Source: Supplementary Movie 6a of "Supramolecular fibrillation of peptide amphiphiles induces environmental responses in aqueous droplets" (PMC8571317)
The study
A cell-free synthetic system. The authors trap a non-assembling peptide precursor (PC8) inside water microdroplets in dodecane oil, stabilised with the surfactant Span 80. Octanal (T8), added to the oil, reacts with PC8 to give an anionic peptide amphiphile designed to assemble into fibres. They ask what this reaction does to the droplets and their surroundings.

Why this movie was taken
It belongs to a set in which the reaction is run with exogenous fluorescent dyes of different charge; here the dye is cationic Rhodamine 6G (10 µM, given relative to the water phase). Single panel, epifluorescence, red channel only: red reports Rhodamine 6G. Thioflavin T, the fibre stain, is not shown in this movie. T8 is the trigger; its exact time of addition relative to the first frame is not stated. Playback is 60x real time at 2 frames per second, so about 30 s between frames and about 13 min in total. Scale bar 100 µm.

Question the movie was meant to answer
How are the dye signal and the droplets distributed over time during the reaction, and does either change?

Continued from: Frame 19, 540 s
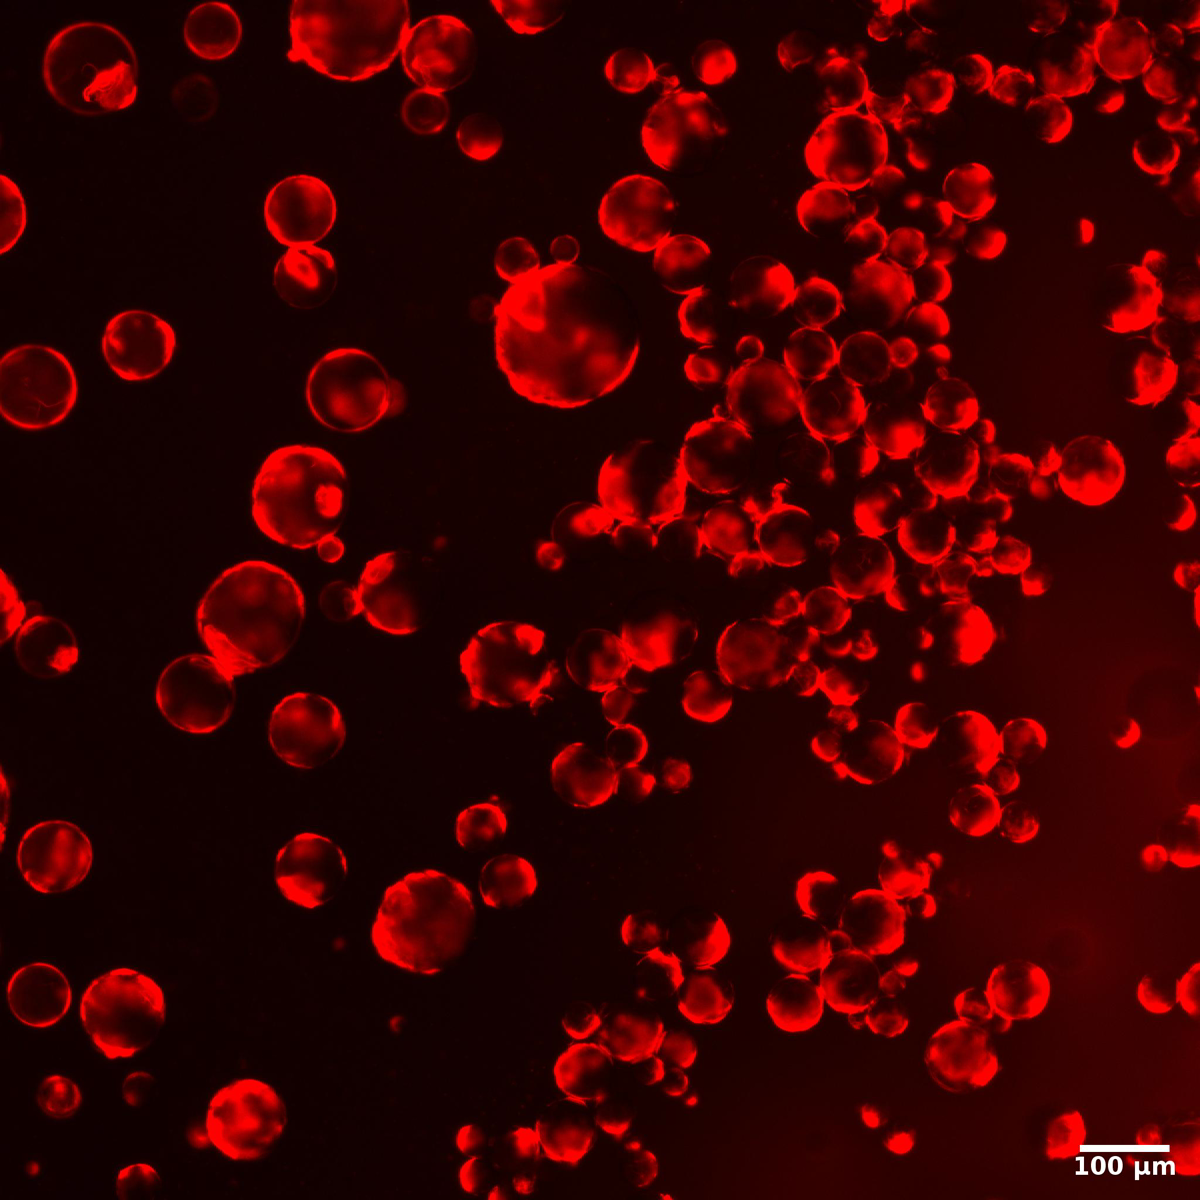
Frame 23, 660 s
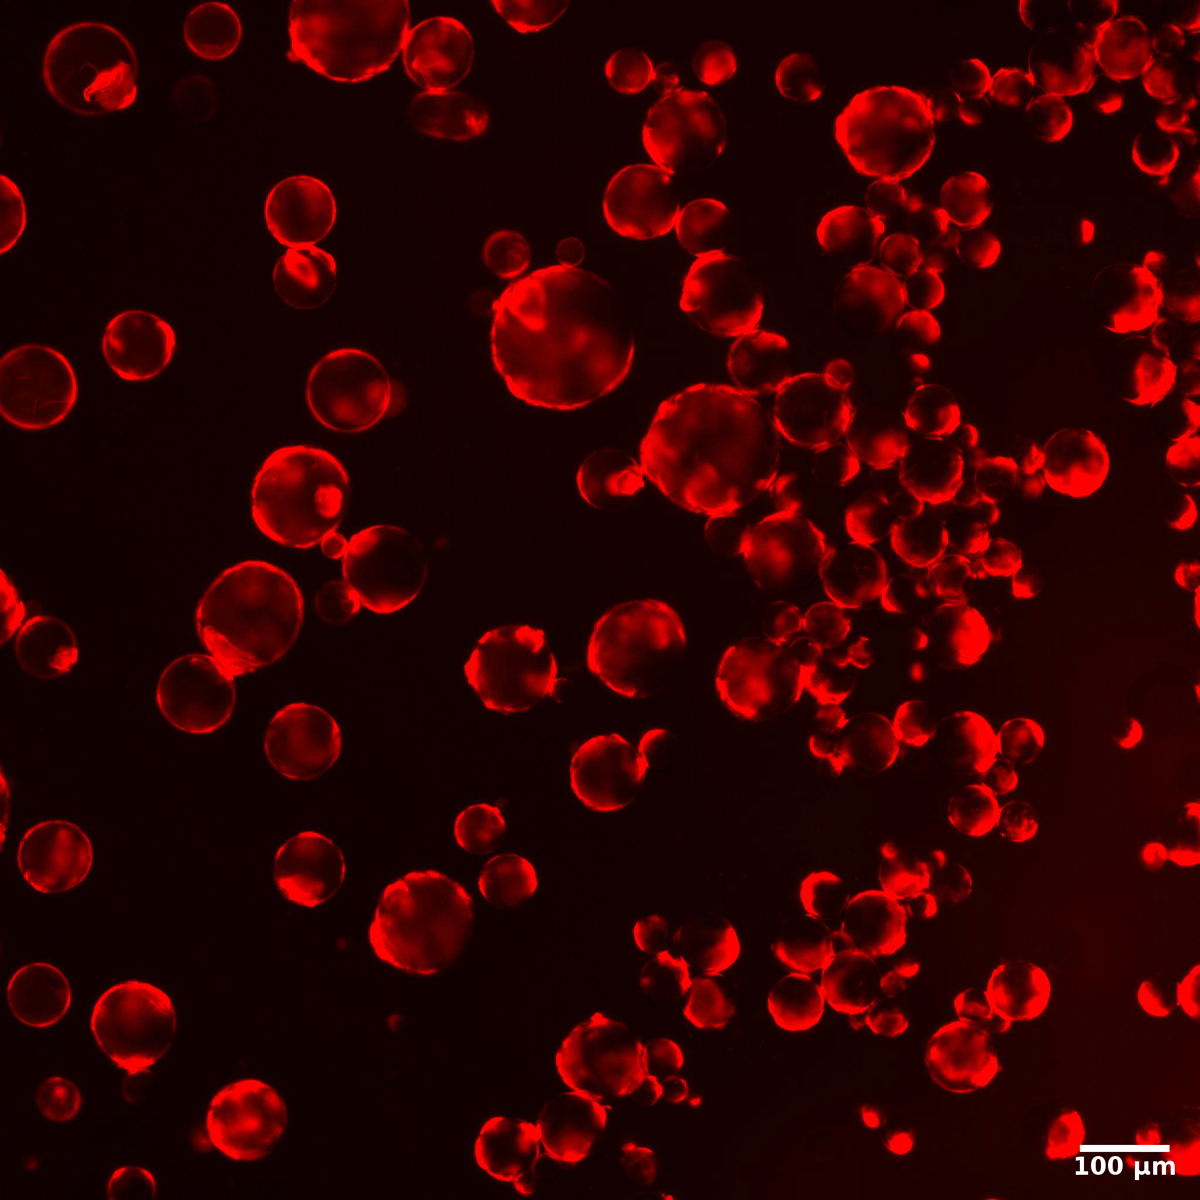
Coalescence now eats into the dense, late-reacting pack, as expected if the Span 80 film fails only some minutes after product starts to form. At the pack's near edge, neighbours become one droplet of about 120 µm by 570 s. It has grown to roughly 150 µm by 660 s, when an adjoining droplet vanishes into it. Pairs above and below also fuse, opening gaps as the pack draws in, while most far-side clusters stay separate.

Relaxation is uneven. Most merged droplets are nearly round within a frame or two, but two small droplets near the early-reacted side join by 630 s and remain elongated, about 90 by 50 µm, at 660 s. This suggests arrested coalescence, with a locally stiff product layer resisting surface tension; in particle-coated droplets, crowding of the coat during fusion can stop rounding in this way (PMC11736840). Other contacts never open: a small droplet with a curved, dye-rich cap stays attached to a newly merged one from 600 s without joining it. Fibres remain unidentified with this dye.

Rhodamine 6G stays on the merged surfaces in patches and rims, the compact lumps persist, and the far-side oil keeps dimming, so fusion does not visibly return dye to the oil. Droplets that do not fuse also dim by roughly 10 to 15%, probably through bleaching or self-quenching.

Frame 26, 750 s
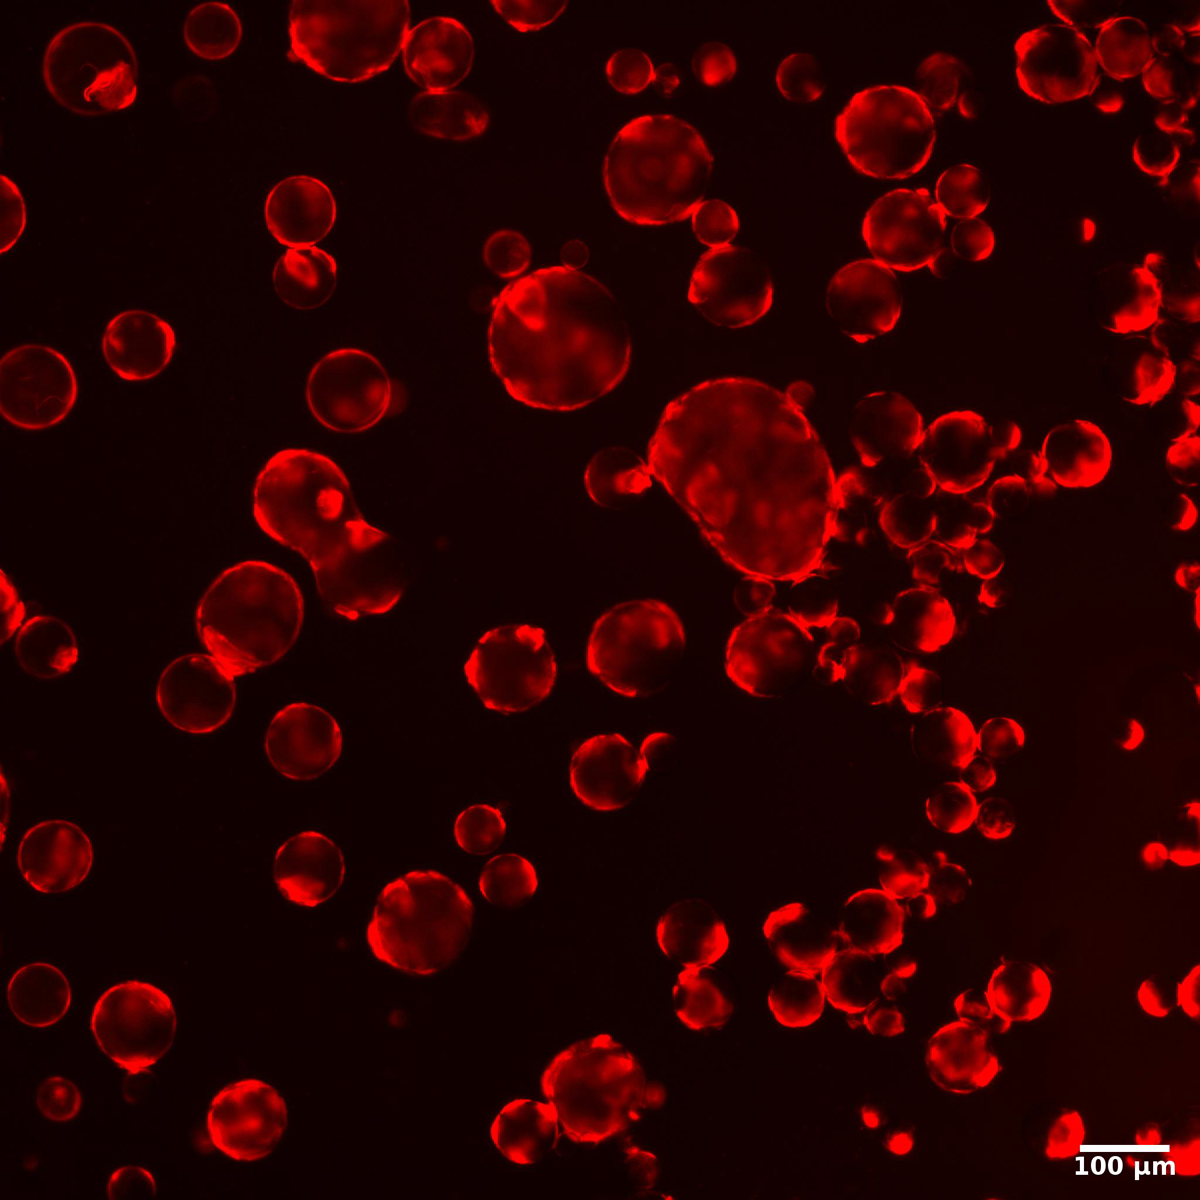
Coalescence has overtaken much of the dense pack and is starting among some far-side clusters, so fusion continues along the path the front took. Here it begins about seven minutes after the front passed, much later than near the edge reached first, so the delay is not fixed; less T8 or slower product build-up on this side could explain that. The pack's largest droplet absorbs neighbours by 690 s, remains oval at 720 s, then takes in the enlarged droplet below it by 750 s, giving an egg-shaped body about 250 by 180 µm. Other clusters fuse into nearly round droplets of about 80 to 120 µm, while the lower far-side clusters stay separate.

In the early-reacted region, two droplets have joined around a small one by 690 s but still keep a waist at 750 s. With the elongated pair also unchanged, this strengthens the case for arrested coalescence: a cohesive interfacial layer probably resists surface tension. Uneven product coverage may explain why other mergers relax.

Rhodamine 6G stays in rims, patches and lumps on fused droplets, while the oil keeps at most about a fifth of its starting signal. Droplets that have not fused since 630 s dim by 15 to 20% without the oil regaining signal, so bleaching or quenching is likelier than release. The dye thus remains captured through fusion, probably by anionic product, though fibres are not identified.

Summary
Span 80-coated water droplets hold PC8. T8 arriving through the oil should convert it at their interfaces into an anionic amphiphile that can bind cationic Rhodamine 6G. At 0–30 s the droplets were round, separate and dimmer than the dye-bearing oil. From 60–90 s, droplets at one edge began capturing dye. A capture front then crossed the field at about 5 to 6 µm/s, passing halfway by 240 s and reaching most far-side droplets by 420 s, while the oil behind it lost signal. Spreading T8 probably drives this front. Captured dye gathered into one-sided caps and lumps inside mostly round outlines, then droplets began coalescing by 300–330 s. Fusion followed the same path, reaching the centre by 420 s, the dense pack's near edge by 570 s and some far-side clusters by 750 s, when one fused body measured about 250 by 180 µm. The region reached first fell quiet after about 390 s. Product probably weakens the surfactant film, yet some contacts never opened and some joined droplets failed to round up, as a stiff interfacial layer would explain. Dye stayed on droplets through fusion, although its signal faded.

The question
Both distributions change. Rhodamine 6G moves from diffuse signal in the oil (0 s) to patches, caps and rims on droplets (240 and 420 s), leaving at most a fifth of the oil signal by 750 s. The droplets change from many small, separate bodies to fewer, larger ones (420, 540 and 750 s), with far-side clusters least fused. The movie shows this redistribution clearly but answers only partly why it happens. It has no T8-free control, no fibre stain and no comparison of dye charge. The companion Rhodamine 6G recording with Thioflavin T supports the fibre reading: stained fibres appear as droplets react, and the dye then collects on fibre-rich caps. Electrostatic binding remains an inference; in the companion run Rhodamine B is also taken up from the oil. Total signal is not conserved here: droplets saturate the image, and stable droplets lose about 25 to 40% after 450 s, probably by bleaching or quenching. The transfer therefore rests on its timing and place. Epifluorescence cannot cleanly separate surface from interior signal, and initial quenching in the water remains possible.

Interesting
1. Fusion lags dye capture by about three minutes where the front enters and about seven on the far side, while some early touching pairs never fuse. In the companion Rhodamine B run most clusters also stay separate over 15 min, so capture alone does not ensure fusion. Intermediate product coverage may favour fusion and heavy coverage block it. I am confident of the lag, less of the cause. Vary T8 or Span 80 dose and measure interfacial tension over time.

2. Dye often forms one-sided caps (240 s), at first mostly on the leading side, and some compact lumps persist from 420 to 750 s. In the Thioflavin T companion, fibres first lie scattered and later gather to one side, so caps are probably collected fibres. What gathers them is uncertain. Confocal imaging, photobleaching recovery and tracer beads could separate contraction from flow.

3. Some joined droplets keep a waist or elongated shape (750 s), although most mergers round up. Uneven fibre layers could arrest coalescence, which is moderately likely and is known for particle-coated droplets (PMC11736840), although joined droplets could instead be only adhering, with a film between them. Faster imaging, a water-phase tracer to check mixing, and micropipette measurements of interfacial stiffness would test this.

